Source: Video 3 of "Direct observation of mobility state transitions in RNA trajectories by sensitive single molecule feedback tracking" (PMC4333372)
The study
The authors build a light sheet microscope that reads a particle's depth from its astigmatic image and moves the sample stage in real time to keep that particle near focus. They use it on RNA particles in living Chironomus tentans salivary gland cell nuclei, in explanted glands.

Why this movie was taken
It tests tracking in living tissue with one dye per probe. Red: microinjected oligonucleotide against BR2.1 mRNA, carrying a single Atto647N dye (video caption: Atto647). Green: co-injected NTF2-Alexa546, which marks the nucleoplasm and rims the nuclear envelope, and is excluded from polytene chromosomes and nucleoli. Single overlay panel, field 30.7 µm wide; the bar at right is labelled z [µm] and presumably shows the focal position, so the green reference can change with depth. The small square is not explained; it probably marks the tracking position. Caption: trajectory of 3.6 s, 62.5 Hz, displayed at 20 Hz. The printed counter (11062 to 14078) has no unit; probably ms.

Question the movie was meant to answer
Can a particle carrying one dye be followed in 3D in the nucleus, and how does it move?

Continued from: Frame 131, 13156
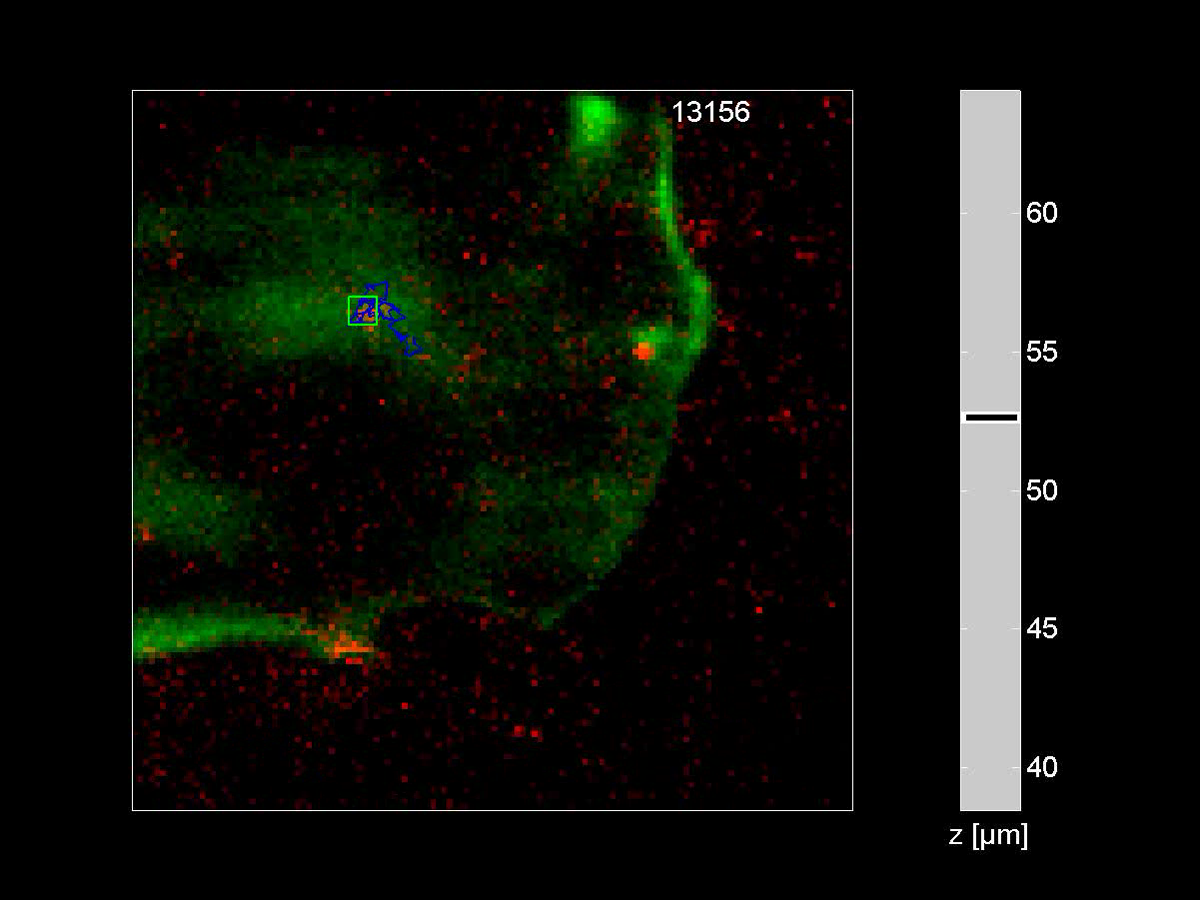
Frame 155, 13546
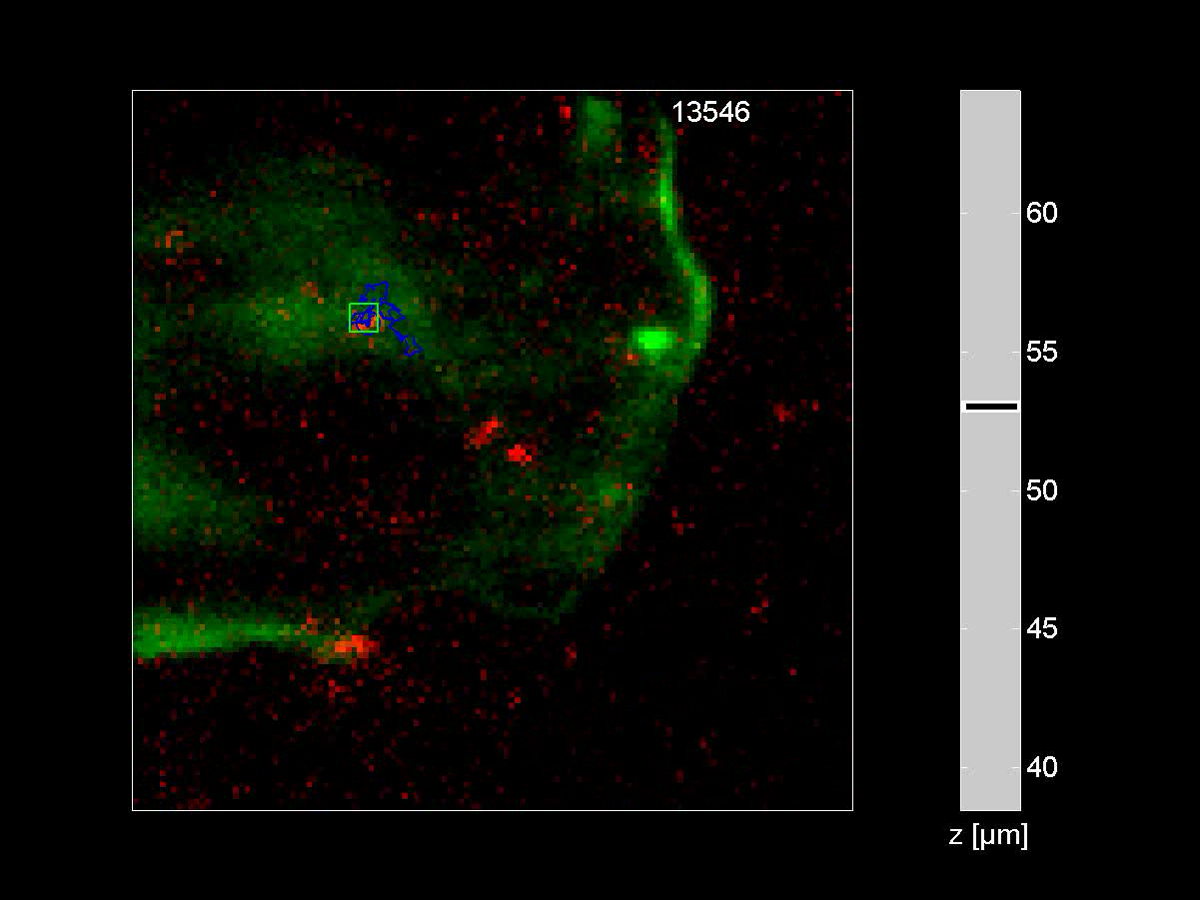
The tracked particle, probably a BR2.1 mRNP, now appears held inside the NTF2-filled channel. It strays about 0.5 µm, returns by 13281 and then stays within roughly 0.2 µm sideways for about 265 ms, when free diffusion at 1 µm²/s would typically give 1.0 µm. Its spot stays visible throughout the 390 ms, and it ends only 0.3 µm from where it began. These small shifts extend the slow phase that began just after 12875. Transient binding or caging by nuclear structures would explain this hold, the longest so far. The late focus swing from 51.8 to 53.0 µm therefore probably includes depth noise or overshoot.

The probe spot at the inner face stays within about 0.7 µm even while focus leaves the depth of the NTF2-rich body, so it does not need to be attached to that body. It weakens at the end without crossing. The probe patch on the lower envelope stays bright when focus returns to 51.8 µm, where it had been weak before, so refocusing alone does not explain its appearance.

Lower in the nucleoplasm, two probe spots appear while focus is steady and persist as it rises, weakening my sectioning explanation for the earlier spots' loss. The stronger stays within about 0.25 µm for 140 ms, perhaps bound mRNP or nascent transcripts.

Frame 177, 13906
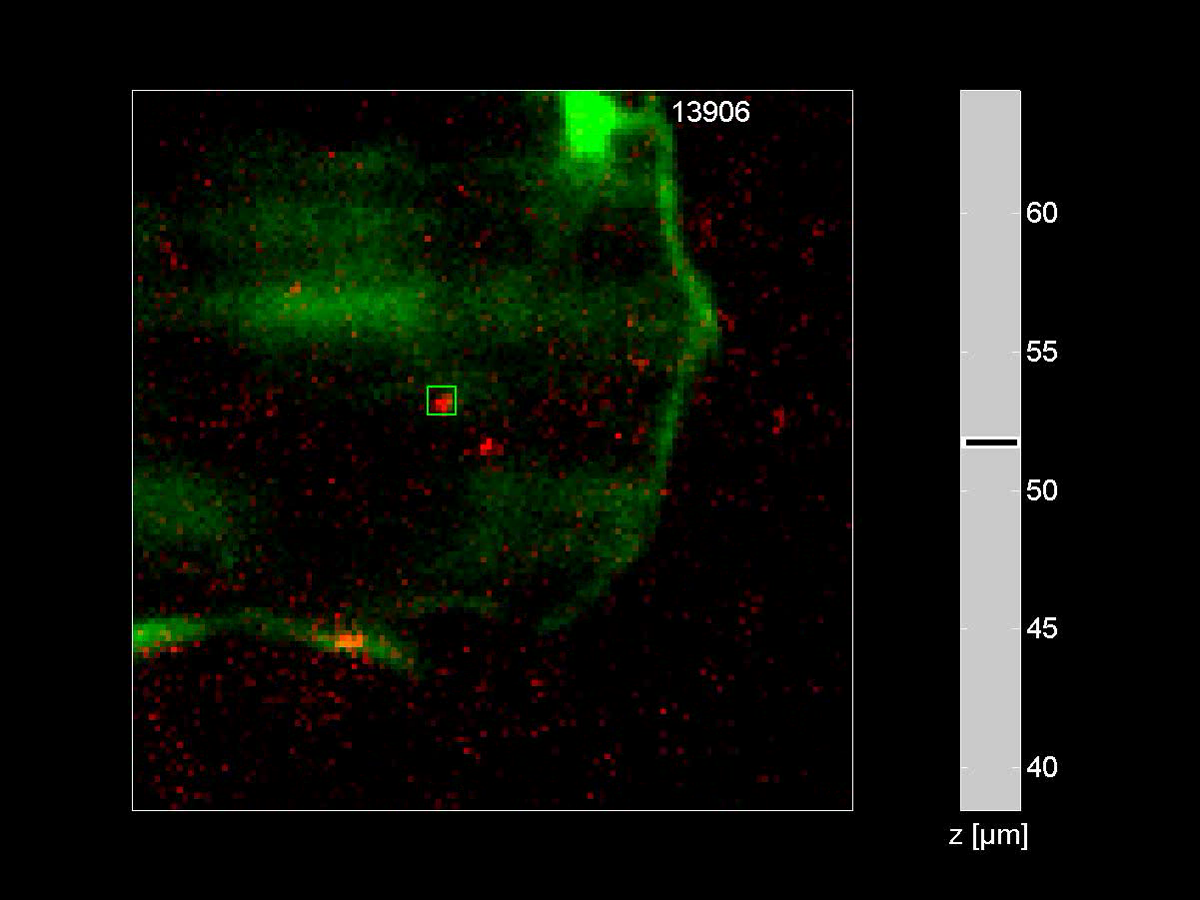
The probe particle followed so far, probably a BR2.1 mRNP, is lost, and the feedback has locked onto a different one. The first stays at its hold site, still bright at 13640 within about 0.4 µm of its earlier positions, and is gone in the next image, at 13656. Its track then ends and focus freezes near 52.4 µm. Having vanished in one step while almost stationary, its single dye probably bleached, though blinking or escape in depth is possible.

The new particle is visible at the channel's lower margin by 13750 and brighter by 13781, about 5 µm from the first one's last position. It shifts about 0.5 µm in the following 125 ms, ordinary for 1 µm²/s. A wide search window opens at 13859 and the particle is locked by 13890, with focus then falling to 51.7 µm.

Of the two probe spots lower in the nucleoplasm, both missing briefly at 13578-13609, the stronger returns near its old place and drifts over 1 µm through further gaps. The weaker is lost by about 13703, shortly before the new particle appears nearly 2 µm away; one fast mRNP is possible, two different ones more likely. With focus frozen through most of this, mRNP motion or dye blinking must contribute, as well as sectioning. The inner-face spot stays within about 0.5 µm for some 200 ms, suggesting retention, and weakens as focus falls, without visible export. The lower-envelope patch persists.

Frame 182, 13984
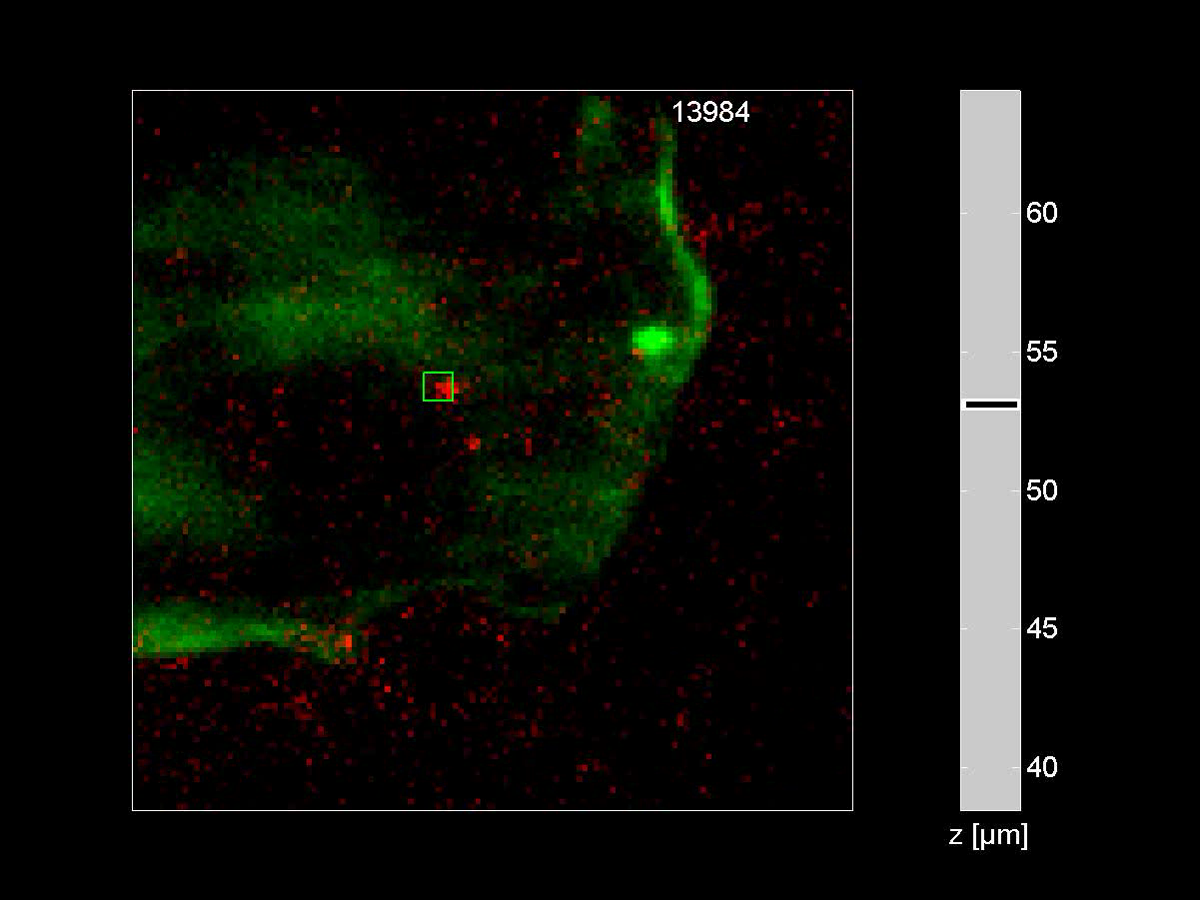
The newly tracked particle, probably another BR2.1 mRNP, is wandering locally at the channel's lower margin. It moves about 0.6 µm sideways into the edge of the NTF2-filled channel in 78 ms, ordinary for free diffusion near 1 µm²/s. Focus rises from 51.7 to 53.1 µm, about 70% of it by 13937. The particle may have risen too, but 1.35 µm is far more than the 0.4 µm typical along one axis, so overshoot or noise in depth probably contributes. A second probe spot below it also stays visible throughout this rise. Unless both rose together, spots remain detectable over a considerable depth, which weakens my earlier use of a compact spot as evidence of descent. Their spacing changes by over 0.5 µm, so they move independently rather than with the tissue.

As focus passes 52.6 µm, the stored reference again shows the compact NTF2-rich body by the envelope, which adds nothing new. Probe on the lower envelope stays in place and weakens at the end, as focus nears 53 µm, fitting retention or trapping without visible export.

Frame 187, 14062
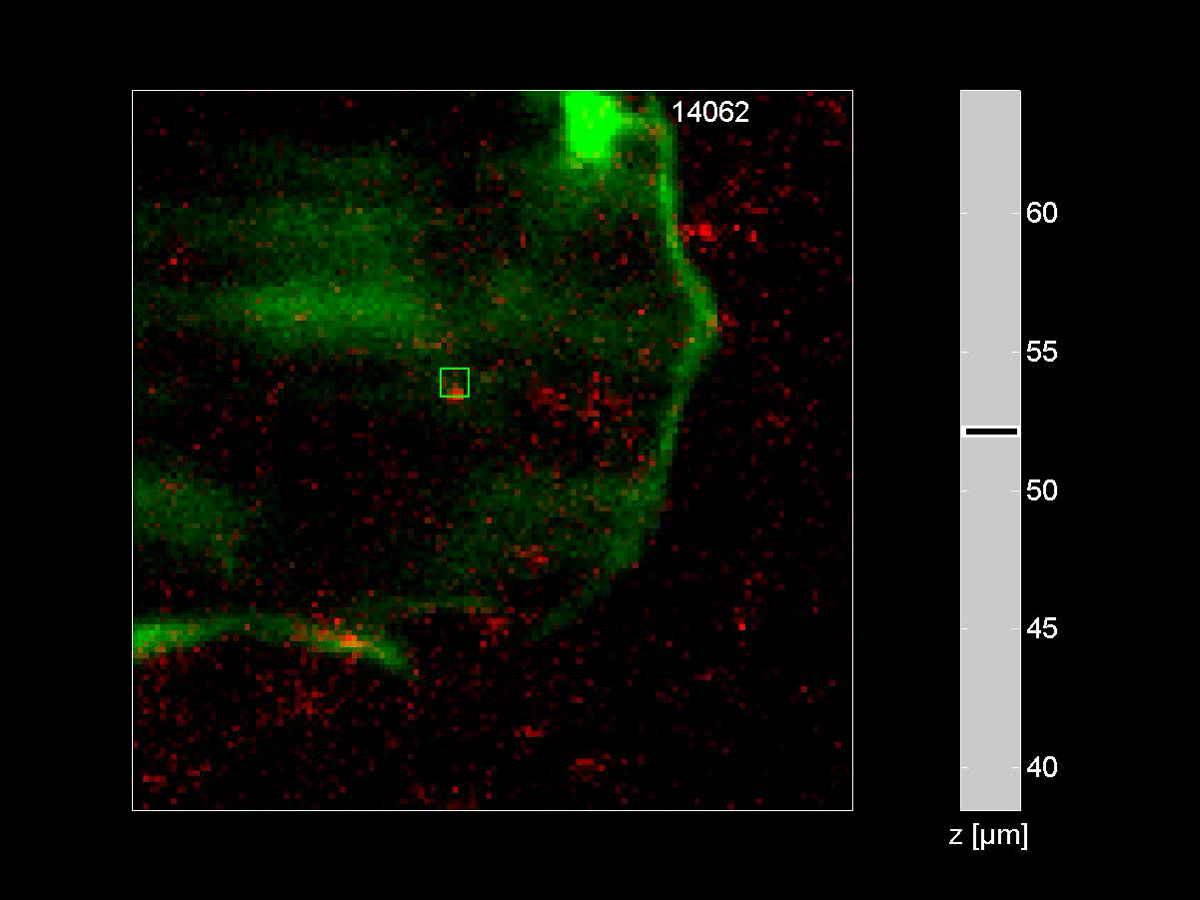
The tracked particle, probably a second BR2.1 mRNP, is still wandering locally at the channel's lower margin. It moves about 0.4-0.5 µm sideways in 78 ms (if the counter is in ms), close to the 0.56 µm typical of free diffusion at 1 µm²/s. Focus falls from 53.1 to about 52.1 µm, mostly at the end, so the particle may have descended, although its spot is then weaker.

The second probe spot below it vanishes by 14000 with focus steady. Several cytoplasmic spots appear simultaneously and then largely hold their places, so the imaged section probably lagged behind the indicator. My inference that spots remain detectable over considerable depth is therefore less secure; blinking or diffusion could also remove that spot.

Toward the envelope, weak probe spots emerge and spread into a loose cluster, perhaps several mRNPs entering the section. At the final depth, the NTF2-rich body vanishes and the one at the fold brightens, as before. Probe on the lower envelope brightens nearly in place, without visible export.

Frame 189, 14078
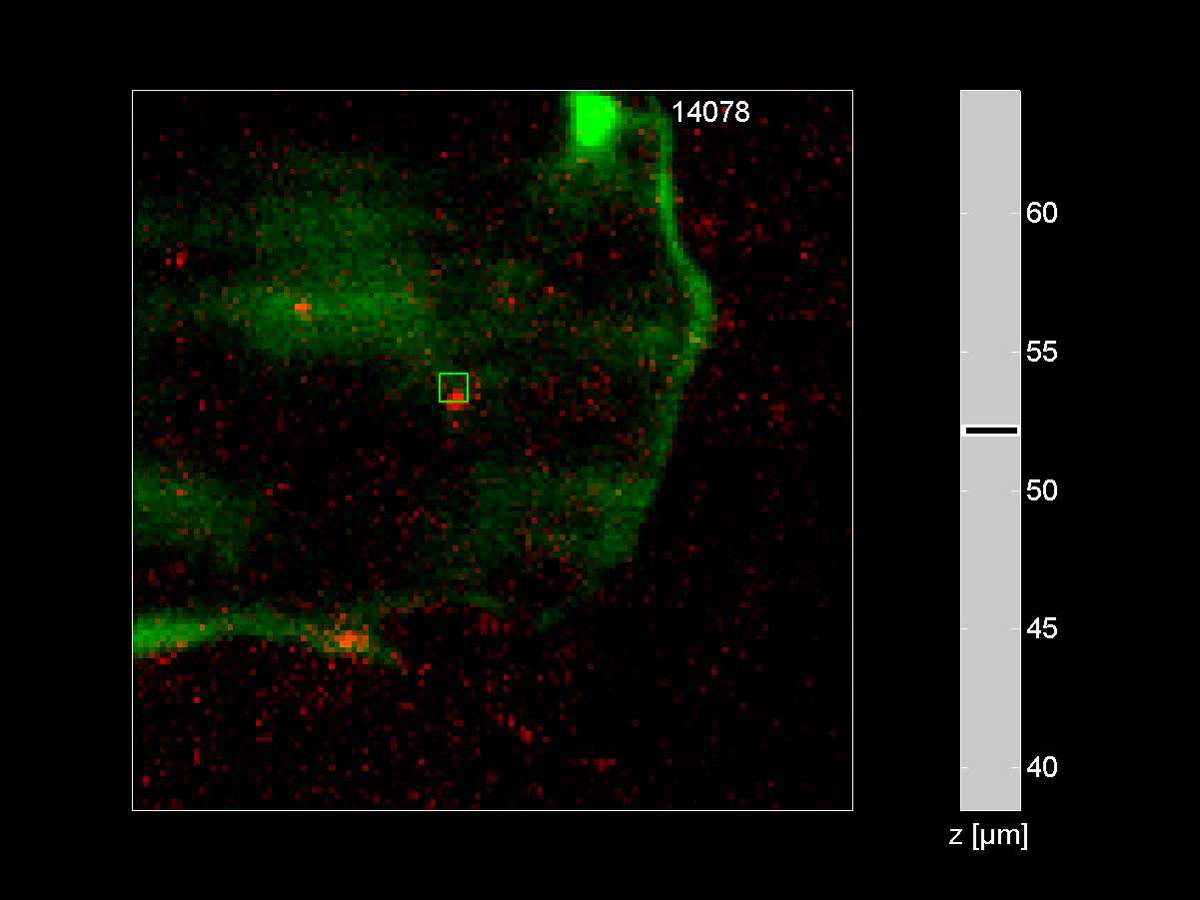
The tracked particle, probably a second BR2.1 mRNP, is still diffusing at the channel's lower margin as the record ends. It shifts about 0.2-0.3 µm sideways in 16 ms, matching the 0.25 µm typical at 1 µm²/s. Its spot recovers some brightness while focus stays near 52.1 µm, so its earlier weakness was probably defocus or few photons.

The loose probe cluster toward the envelope largely disappears and a cytoplasmic spot fades. Both fit the live section still catching up with the last drop in focus, so the cluster gives no firm evidence of several mRNPs gathering there. The NTF2-rich body at the fold also shrinks, but only because a tiny change in indicated focus selects a neighbouring reference slice. A new probe spot in the NTF2-filled channel could be another mRNP coming into focus. Probe on the lower envelope persists, favouring docking or trapping.

Overall, particles carrying very few dyes could be followed, the first for over 2 s: random wandering, then one convincing slowdown with near-stationary phases, and no visible export.

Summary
This salivary gland nucleus packages BR2.1 transcripts into large mRNPs, which wander through nucleoplasm before reaching pores. NTF2 fills the channels between NTF2-poor territories, probably chromosome or nucleolus, and lines the envelope. The counter advances about 16 per image, as ms would at 62.5 Hz, so the record lasts 3.0 s. One probe-labelled particle, probably a BR2.1 mRNP, was picked out by 11328, after a failed lock at 11156, and followed to 13640. It left the edge of an NTF2-poor territory by 11531 and wandered mainly inside one channel, reversing toward the envelope at 12078 and again just after 12875, without reaching it. It then slowed sharply, staying within about 0.6 µm sideways until 13640, and vanished in one image; bleaching is likely but unproven. A second particle was locked by 13890 and wandered at the channel's lower margin until 14078. Focus ranged over about 5 µm. The NTF2 picture repeats exactly at each indicated focus, so it is a stored reference stack rather than a live signal, and the live probe image trails the indicator by about two images. No spot visibly crossed the envelope.

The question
Partly. A dim particle can be followed sideways in living tissue for about 2.3 s (11312–13640). The frames at 11531, 12078 and 13156 show its lengthening track, and the recovery at 12109 shows reacquisition after fading. Motion in depth is less secure: the indicated focus swings as much over 80 ms while the particle is nearly still sideways as while it wanders, more than free diffusion would give, which suggests noise or overshoot. One dye per probe does not prove one dye per particle, because several probes could bind one transcript. Sideways the particle spread at about 1 µm²/s for most of the run to 12875 and at 0.15 µm²/s or less afterwards. Earlier work on Balbiani ring mRNPs found fractions near 2, 0.5 and 0.08 µm²/s (PMC2909143). One track gives no firm coefficient, and there is no sign of directed transport. The caption's 3.6 s trajectory is not seen here, and the source is uncertain.

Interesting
First, the tracked particle slows for about 750 ms before vanishing (12890–13640), with two nearly still phases (12890–13015, 13281–13546), within NTF2-filled nucleoplasm rather than visibly against a chromosome. It may bind or be caged by an unlabelled structure. A hold is likely; its cause is unknown. Many tracks compared with inert particles of similar size, plus chromatin labelling, would test this.

Second, probe signal on the envelope keeps its place: one spot until about 12140, and a lower patch that appears by 13125 and lasts to 14078. The patch was weaker or absent at the same focus earlier, so refocusing alone does not explain it. Docked mRNPs or trapped probe could. Persistence is fairly certain, docking is not. A scrambled probe and labelled nucleoporins would help.

Third, compact NTF2-rich bodies adjoin the envelope at particular depths of the reference stack, sometimes with live probe beside them (13156). They could be pore clusters, short folds or NTF2 aggregates. I am fairly sure they are local structures, but unsure that mRNPs associate with them, since the two signals were not recorded together. Nucleoporin labelling imaged live with the probe, then electron microscopy, could distinguish these.

